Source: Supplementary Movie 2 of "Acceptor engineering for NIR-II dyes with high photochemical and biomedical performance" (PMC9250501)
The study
The authors make small-molecule dyes that emit in the second near-infrared window (NIR-II, 1000–1700 nm), compare their chemistry and brightness, and use one of them, FT-TQT, to image blood and lymph vessels in living mice.

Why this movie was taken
It tests the dye as a way to follow a drug's action on tumour vessels. An anaesthetised nude mouse carries a xenograft of human 143B osteosarcoma cells, inoculated on the right leg. It received combretastatin A4 phosphate (CA4P, 10 mg/kg), a drug aimed at tumour vasculature; 30 min later FT-TQT complexed with fetal bovine serum (FT-TQT@FBS, 10 mg/kg) was injected. Filming began about 5 min after the dye. Single greyscale panel: brighter means more dye signal. Exposure 3000 ms, 1350 nm long-pass filter; the printed clock runs 0.00 to 8.95 min, about 3 s per frame. Scale bar 1 mm. The text does not say what the white arrowhead marks. No untreated control is shown.

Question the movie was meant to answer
Does the appearance of the tumour vessels change over time after CA4P, and if so how and where?

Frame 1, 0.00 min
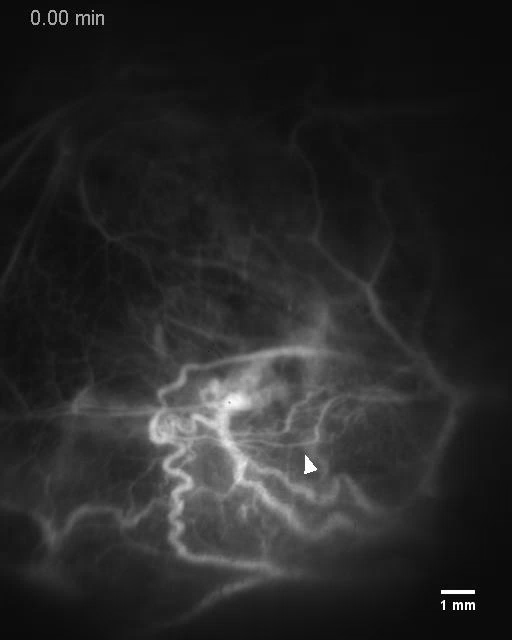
A human osteosarcoma on the mouse's leg feeds on vessels it has recruited from the host, so the endothelium here is mouse and the tumour cells are human. FT-TQT carried on serum proteins, probably mostly albumin, labels plasma; brightness therefore reports how much dye-laden plasma a vessel holds, plus any that has leaked out, but not flow directly. In other tumours, such vessels are tortuous, leaky and poorly covered by pericytes, and rely heavily on microtubules to keep their endothelial cells flat. CA4P is dephosphorylated to combretastatin A4, which depolymerises those microtubules; elsewhere this activates RhoA, rounds and contracts the endothelium, raises permeability and cuts flow within minutes to hours.

The drug has already acted for about 35 min, so this is no untreated baseline. Dye has nonetheless reached the network: thick corkscrew vessels and a tight coil converge near a bright trunk, and fine branches run just above the arrowhead, while smoother, dimmer, regularly forking vessels in the surroundings look like host supply or drainage. The brightest focus, at the trunk's end, has a hazy margin, which could be leaked dye, pooled blood or dense vessels out of focus. Only later frames can separate these, or show whether the fine branches stay filled.

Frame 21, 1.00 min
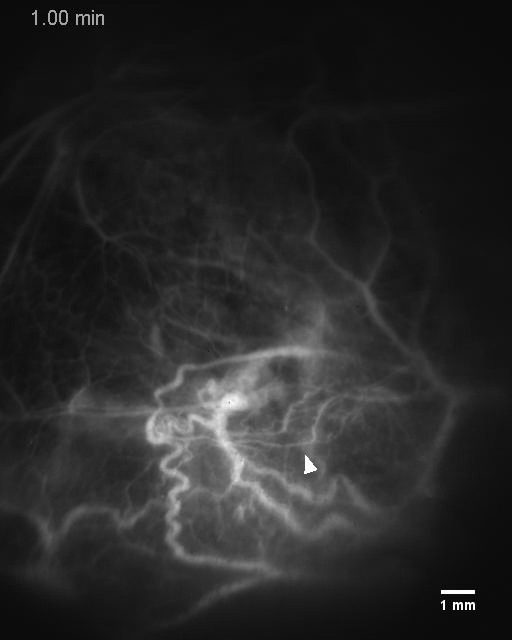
The tumour's vessels hold their plasma through this minute, about 36 min after CA4P. The corkscrew vessels, the coil and the trunk keep their course and approximate calibre, and the fine branches above the arrowhead stay continuous and filled, with no gap or pinched segment. Any slight dimming or sharpening is no larger than could come from the small shift of the whole leg, probably breathing or settling.

Filled does not mean perfused: dye has been circulating for minutes, so a stalled vessel would keep its trapped plasma and look the same. The endothelium may therefore already be contracting or flow slowing without showing here. The hazy focus at the trunk's end neither spreads nor brightens clearly, which argues against rapid leakage during this minute but still allows slow leakage, earlier leaked dye, pooled blood or deeper vessels. The surrounding host vessels also keep their signal, so there is no tumour-selective change yet.

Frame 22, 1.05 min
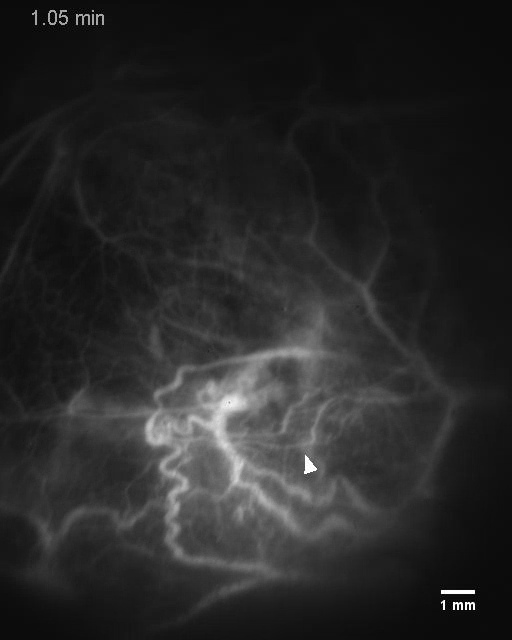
The tumour's vessels show no selective change over these three seconds. The thin vessels running from the trunk toward the arrowhead lose about a quarter of their contrast, including where one meets the ascending branch, but they can still be traced. The thick corkscrew vessel and the long vessel arching over the trunk soften too, by about a sixth, while keeping their course.

A loss of definition shared by thick and thin vessels is not evidence of closure. The leg moves about 0.04 mm during or between the 3 s exposures, and such movement blurs the thinnest vessels most.

A lasting fade confined to the small vessels would be different: it would suggest that they were losing plasma because an upstream vessel had constricted or their own endothelium had narrowed them. Endothelial contraction after microtubule loss normally builds over minutes, so it is an unlikely cause of so quick a change. The hazy focus does not spread, so there is still no sign of rapid leakage.

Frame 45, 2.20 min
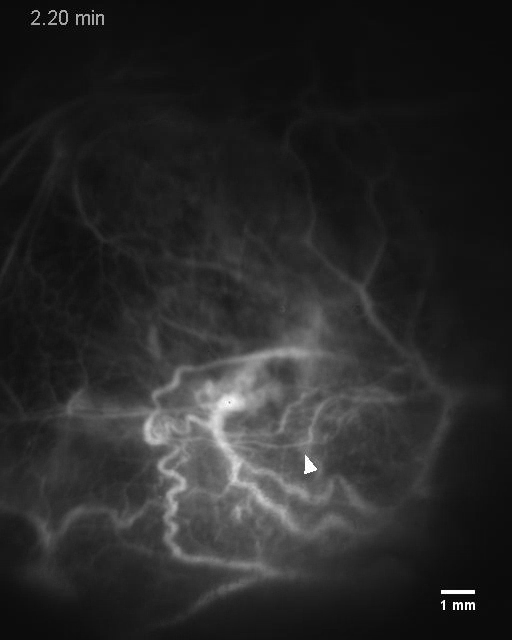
The thin vessels between the trunk and the arrowhead recover their full contrast at the next exposure, three seconds later, and stay continuous to the end of this interval. The earlier fading was therefore blur, not the start of closure; endothelium rounded up by microtubule loss would be unlikely to reopen a lumen that fast.

A slower change now begins elsewhere in the tumour. From about 1.7 min the coil and its corkscrew link to the trunk dim, the link by roughly 8%. By about 2.2 min the fine vessel joining the coil's underside to the trunk has lost about a quarter of its signal above its surroundings, and the lower trunk, just above its fork into two thick zigzag vessels, looks slightly thinner. The mesh beyond the arrowhead meanwhile brightens slightly and most host vessels hold steady, so a general loss of dye does not explain this. Less inflow or early endothelial contraction could, about 37 min after CA4P; a small tilt may contribute. The hazy focus does not spread, so rapid leakage has no support.

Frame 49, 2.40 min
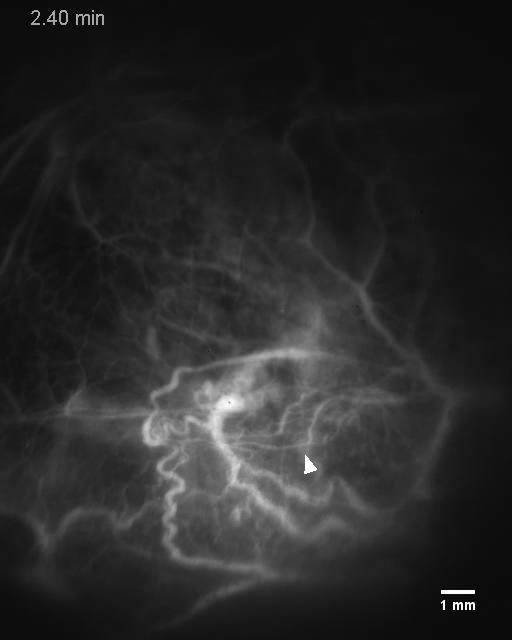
The tumour's vessels show no abrupt new response over these 12 seconds, about 37 min after CA4P. The lower corkscrew and zigzag vessels hold their calibre, and the thin vessels from the trunk toward the arrowhead remain continuous to their junction with the ascending branch.

The fan of fine branches leaving the trunk and the cross-links between the ascending branches look slightly crisper by the end, but the small host vessels away from the tumour sharpen too. A shared change of this kind points to a steadier leg or better focus rather than to new vessels filling.

The coil, its fine link to the trunk and the lower trunk do not regain the signal they had lost, even in this sharper view. That makes blur a poor explanation for their dimming and favours a real, still modest, loss of plasma there. The cause could be contraction of their own endothelium or reduced inflow from upstream. The haze around the brightest focus does not spread, so rapid leakage still has no support, and flow speed remains unseen.

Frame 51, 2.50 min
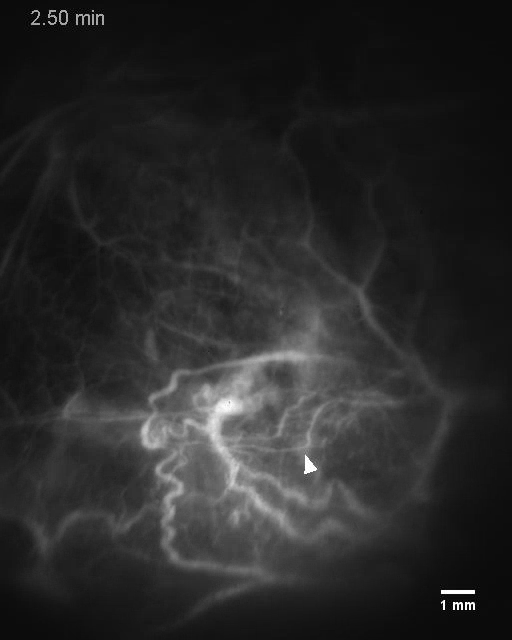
The tumour's vessels show no new response over these six seconds, about 37 to 38 min after CA4P. The corkscrew vessels, coil and trunk keep their plasma and calibre, and the thin vessels toward the arrowhead are still continuous to their junction with the ascending branch.

Fine vessels in both the tumour and the surrounding host tissue soften midway, and the tumour's are crisp again three seconds later. The leg shifts slightly, and some host vessels on its far side stay a little fainter, so a small change in tilt or focus explains this better than emptying and refilling. Endothelial contraction caused by microtubule loss would not be expected to reverse so quickly, or to spare the tumour while dimming host vessels.

The haze around the brightest focus does not spread, so rapid leakage remains unsupported. Continued filling still cannot show whether blood is moving at normal speed.

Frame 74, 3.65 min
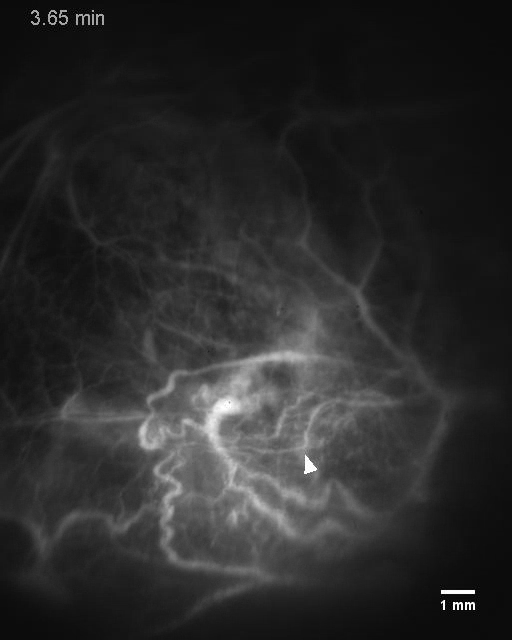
The lower trunk narrows through this minute, about 38 to 39 min after CA4P. Just above its fork into the zigzag vessels, its apparent width falls from about 0.23 to 0.19 mm and it loses about a quarter of its signal above the surroundings, while the zigzag vessels beside it keep their calibre. The fine link from the coil to the trunk pales further. A local change next to stable vessels is hard to explain by tilt or focus, so the endothelium or wall of this segment has probably contracted, or its filling pressure has fallen.

The upper trunk, next to the brightest focus, becomes slightly fuller at the same time, and the mesh beyond the arrowhead gains more than a tenth in signal. Plasma may be collecting on one side of the narrowing, but the direction of flow is unknown; extra inflow, slow leakage into the mesh or slow filling of small vessels could add dye.

The thin vessels fanning from the trunk still reach the ascending branch beside the arrowhead, and no vessel I can trace closes.

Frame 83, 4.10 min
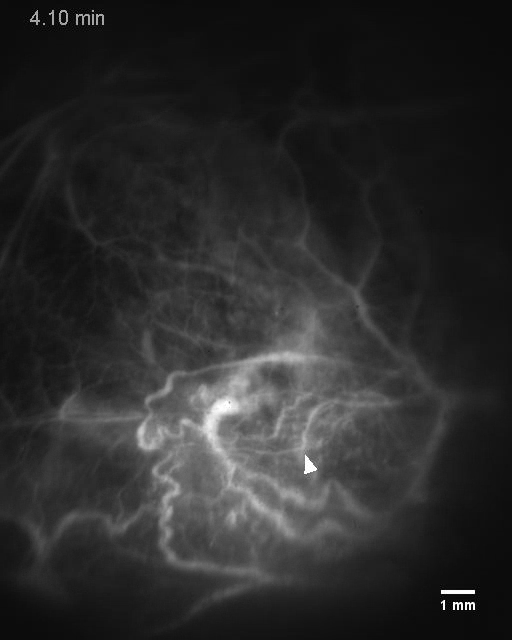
The tumour continues to redistribute its plasma over these 27 seconds, about 39 min after CA4P. The lower trunk loses a further seventh of its signal above the surroundings and now looks like a thin strand above the fork, and the fine link from the coil is barely distinct. The upper trunk brightens by about 3% and the mesh beyond the arrowhead by about 6%, both continuing their rise of the previous minute.

This pairing keeps pooling behind a narrowed segment plausible, although more inflow to the upper trunk would look similar. With a related combretastatin in rats, constriction of host arterioles by a third to a half preceded narrowing of tumour vessels and stagnation in the drainage vessels (PMC2394288), so the cause may also lie upstream.

The lowest thin vessel still meets the ascending branch beside the arrowhead. It and the arching vessel soften slightly together with several other vessels, which a small movement could explain. The haze around the bright focus does not clearly spread, so any leakage must be slow or diffuse.

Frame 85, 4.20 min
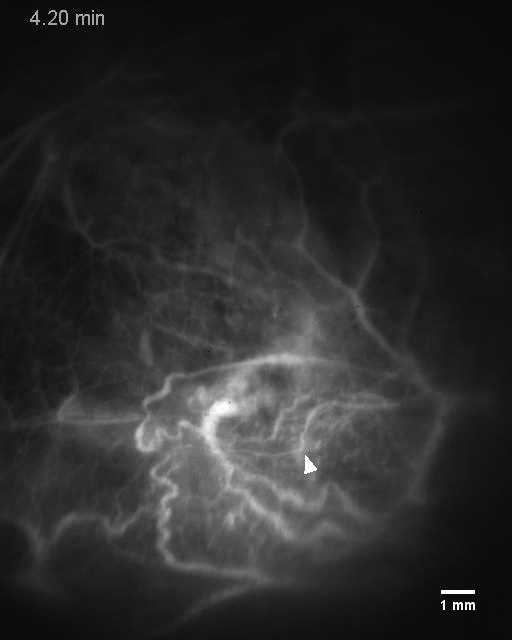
The tumour's vessels keep their plasma over these six seconds, about 39 min after CA4P, and show no new response. The corkscrew vessels and coil hold their calibre, the lower trunk stays as thin as it has become, and the lowest thin vessel still runs unbroken from the trunk to the ascending branch beside the arrowhead. The thin vessels there soften midway and are crisp again three seconds later, as happened around 2.5 min. Thick tumour vessels and host branches blur with them, so leg movement during the exposure, perhaps a breath, explains this better than a stall and refill.

The lower trunk does not refill when the view sharpens again, which supports a lasting narrowing there rather than blur. The haze around the bright focus stays confined, again with no sign of rapid leakage. Any contraction of the endothelium therefore shows so far in one thick segment and its fine neighbours, not throughout the tumour, and slowed flow elsewhere would still be hidden.

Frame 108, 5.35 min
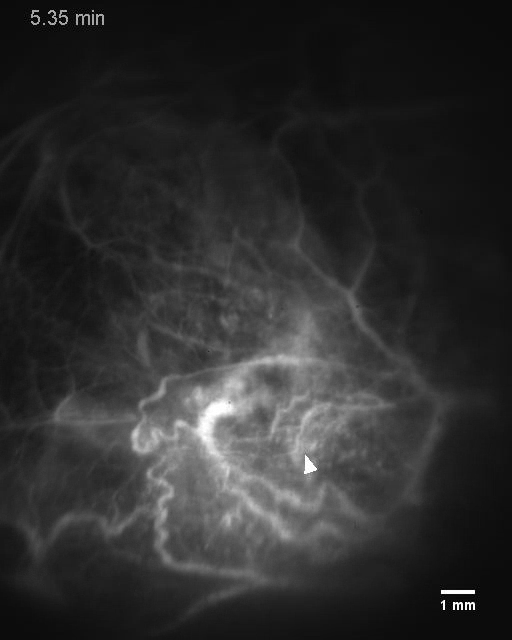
The lowest thin tumour vessel between the trunk and the arrowhead starts to lose plasma, about 39 to 40 min after CA4P. It is a clear line until about 4.8 min, then fades gradually, most visibly in its outer half, until it has lost about a third of its signal above the surroundings; at 5.35 min it is faint but still traceable. The lower end of the ascending branch fades with it. The neighbouring upper thin vessel becomes slightly clearer over the same time, so blur is a poor explanation and the loss is local.

The upper trunk meanwhile approaches saturation, the mesh beyond the arrowhead gains about 17%, and the coil's link to the trunk begins to refill. The lower trunk stops thinning at roughly 0.16 mm. Contracted endothelium, or a fall in driving pressure, is probably reducing filling of some lumens while plasma collects elsewhere; redirected flow or leakage into the mesh could also fit. A rounded focus also becomes distinct in the tissue beyond the arching vessel. The forked host vessels stay filled.

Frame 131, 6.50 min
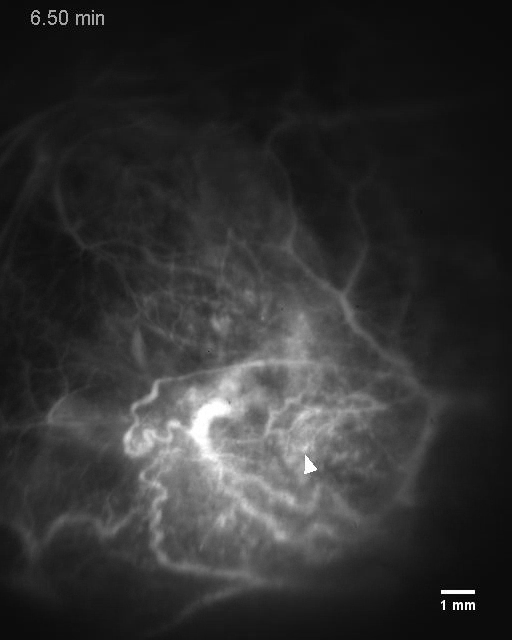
The tumour is redistributing its plasma further, about 40 to 41 min after CA4P. The upper trunk fills gradually until most of its curve is saturated, and the coil refills, its link to the trunk brightening by about 15%. The mesh around the ascending branch gains signal until that branch no longer stands out as a single line. The lowest thin vessel continues to fade: a short stub remains at the trunk until about 6.1 min, and by the end it is nearly lost. An upper thin vessel still reaches the neighbouring branch, so the bed is not shut down.

Pooling fits: contracted endothelium probably raises resistance in the thinned lower trunk, small vessels or outflow, and plasma collects behind it. Dilation or redirected inflow could also brighten the trunk and coil, and leakage could contribute to the mesh.

The long vessel arching over the trunk dims by about a tenth and looks thinner, and the straight vessels reaching the coil from the surrounding tissue lose contrast. The tumour drifts about 0.2 mm, so focus may contribute, but the forked host vessels drift as far and keep theirs.

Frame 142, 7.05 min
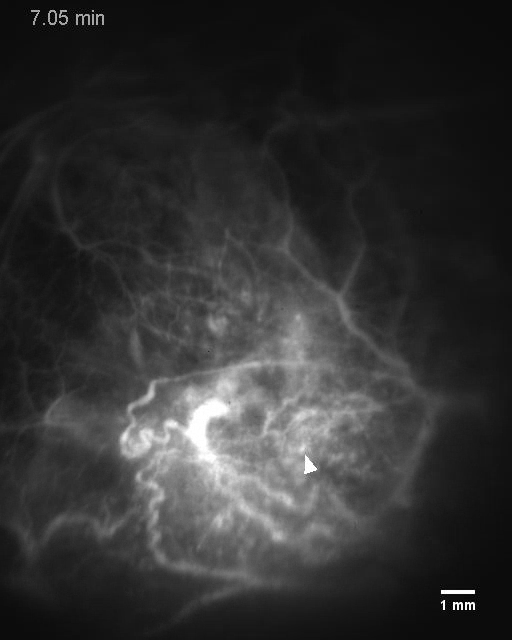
The tumour keeps accumulating plasma in its upper trunk, about 42 min after CA4P. Saturation creeps down the trunk until it reaches the point where the fan of thin vessels leaves, gradually and without reversal, and the coil and its link to the trunk brighten with it by about 5 to 7%. The upper thin vessel keeps nearly all of its own signal and can still be followed faintly to its neighbouring branch; it stands out less mainly because the tissue around it brightens. The loss of fine vessels has therefore not clearly spread beyond the lowest one.

Plasma could be collecting behind vessels whose contracted endothelium raises resistance, although the direction of flow is not shown and blocked outflow further downstream would look similar. Diffuse signal also rises around the trunk's base and near the arrowhead, which leaves room for leakage or for glare from the saturated trunk.

The lower corkscrew vessel stays filled and does not brighten. The forked host vessels move with the leg and gain little of their own signal, though glow from the tumour's margin rises around them, so the response remains centred on the tumour.

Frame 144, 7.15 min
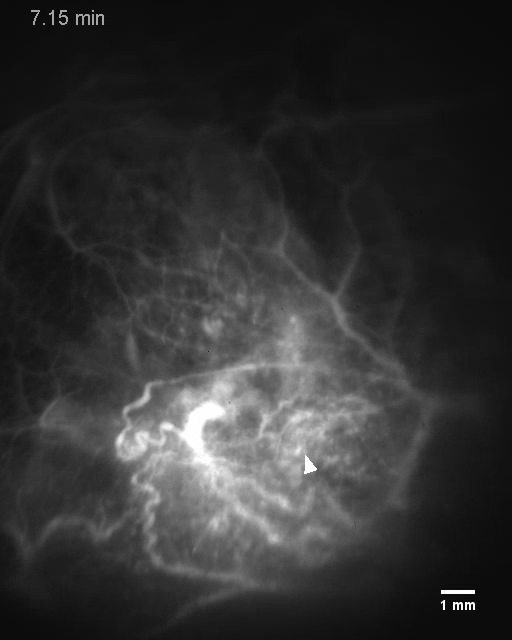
The tumour shows no abrupt vascular response over these six seconds, about 42 min after CA4P, but its slow build-up continues. The saturated part of the upper trunk enlarges by roughly 6%, the same pace as in the preceding half minute, so the plasma collected there is neither draining nor at a standstill. The coil and lower corkscrew vessels remain filled without visible narrowing.

The upper thin vessel can still be followed faintly from the trunk to its neighbouring branch. The lowest thin vessel remains untraceable to the ascending branch, which keeps local plasma loss likely there, although haze now lies over its course.

All vessels soften midway and sharpen again three seconds later while the leg shifts about 0.15 mm, host vessels included. Any crisper look of the mesh near the arrowhead is therefore better explained by focus or tilt than by new filling. Contracted endothelium slowing outflow still fits the pooling, but leakage, and inflow redirected into the trunk, remain possible.

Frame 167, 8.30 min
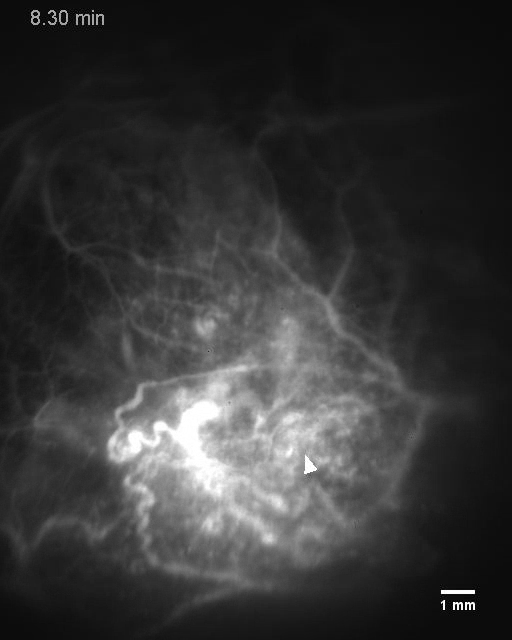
The tumour's plasma build-up spreads strongly into the vessels connected to the trunk, about 42 to 43 min after CA4P. Over the minute, the corkscrew link and coil brighten gradually until they are nearly saturated, and a broad mottled patch lights up around the thinned lower trunk. The lower corkscrew vessel does not brighten, and the forked host vessels gain little beyond the glow around them, so the response is selective even within the tumour.

Back-pressure from contracted, high-resistance vessels could explain this, but stalled flow alone would not add signal: the lumens must hold more plasma, through distension or fewer red cells, or receive more inflow. The patch surrounds the very segment that had narrowed, so leakage from a damaged wall there is possible, as is glare.

Meanwhile, the far half of the arching vessel fades, and the straight vessels reaching the coil from the surrounding tissue become hard to see. The ascending branch near the arrowhead, already indistinct, stays buried in rising diffuse signal. Reduced filling is probable, though haze or tilt could hide these vessels; complete closure is not shown.

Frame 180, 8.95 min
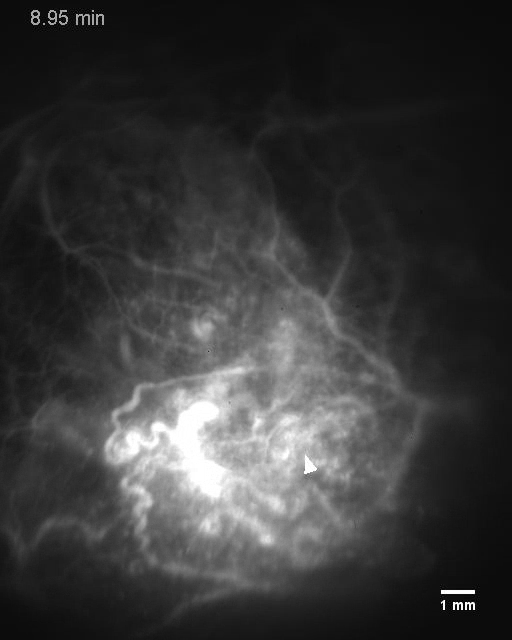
The tumour's plasma build-up now concentrates at the trunk's base, about 44 min after CA4P. Over these 39 seconds the mottled patch there fills in steadily from the trunk side until it is one saturated area about 0.8 by 1 mm, hiding the origins of the fan of thin vessels and the lower trunk that had earlier thinned. Because it outgrows any vessel outline, leakage through contracted, gapped endothelium, or bleeding from a damaged wall, now seems as plausible as the intravascular pooling I favoured. Distended overlapping vessels or glare could still contribute.

The coil and corkscrew link change little, and host vessels gain almost nothing of their own. The upper thin vessel still reaches its neighbouring branch, so flow paths persist, while the lowest remains untraceable.

Across the movie, the tumour's vessels changed locally: the coil, its fine link and the lower trunk lost signal first, by about 2 min; the upper trunk filled from about 2.5 min; the lowest thin vessel faded from about 4.8 min; and the coil then refilled. This fits CA4P disrupting endothelial microtubules, but without an untreated tumour, ordinary dye accumulation in leaky vessels cannot be excluded.

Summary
The tumour recruits mouse vessels, and FT-TQT on serum proteins reports the labelled plasma they hold or leak. CA4P's product depolymerises endothelial microtubules; elsewhere this contracts endothelium and raises permeability, and tumour vessels can fail within minutes (PMC7303175). Filming covers about 35–44 min after the drug. Four brief softenings (1.05, 2.5, 4.15 and 7.1 min) affect all vessels and are movement blur. The first lasting losses are local: the coil dims from about 1.7 min, and by 2.2 min its fine link to the trunk fades and the lower trunk thins, from about 0.26 to 0.16 mm by 4.4 min. The mesh brightens gradually through the movie and the upper trunk from about 2.5 min, saturating by 6.5 min. The lowest thin vessel fades from about 4.8 min and is nearly lost by 6.5 min, while an upper one persists. The coil refills from about 5 min, and a saturated patch about 0.8 by 1 mm ends the movie around the thinned trunk segment. Pooling, extra inflow, leakage and bleeding remain possible. Host vessels stay continuous; the forked ones brighten modestly as glow rises around them.

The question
Yes, the appearance changes, but the movie answers only partly whether CA4P is the cause. Compare 0.00 min, when vessels are distinct, with 4.10 min (lower trunk thin, upper trunk and mesh gaining dye), 7.05 min (trunk saturated, lowest thin vessel lost) and 8.95 min (coil and trunk base near saturation, zigzag vessels less continuous, outer half of the arching vessel faded). The change is concentrated in the tumour and both gains and losses occur, which fits vascular disruption. However, no untreated tumour or pre-drug view is shown here, and in the paper's companion movie a 143B tumour with no CA4P mentioned also builds diffuse signal within 100 s of dye. That movie used another filter and exposure, so it is no matched control. Saturation, haze and 0.8–1.5 mm of drift prevent firm claims of closure or rupture; the fixed arrowhead ends over different tissue.

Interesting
First, the lower trunk starts to thin at about 2 min, slightly before the upper trunk starts to fill, and the final bright patch forms around that same segment. A constriction that holds plasma back and later leaks would explain both, but the direction of flow is unknown. A related drug constricted host arterioles in rats (PMC2394288), so falling inflow is a rival. The order is fairly sure, the cause is not. Tracking red-cell speed and direction, with vehicle controls, would test it.

Second, the straight vessels reaching the coil from the surrounding tissue keep their contrast to about 4.8 min, then lose most of it by 8.95 min, as the coil refills. If they drain it, narrowing could trap plasma; if they feed it, another inflow is needed. The fading is fairly sure, though focus and haze contribute. Refocused imaging and Doppler flow measurements would help.

Third, rounded bright foci appear beyond the arching vessel from about 5 min, and one grows steadily to the end. They could be leaks, microbleeds or slowly filling tumour vessels. Their appearance is fairly sure, their identity unknown. Histology for endothelium, red cells and extravasated dextran would distinguish these.

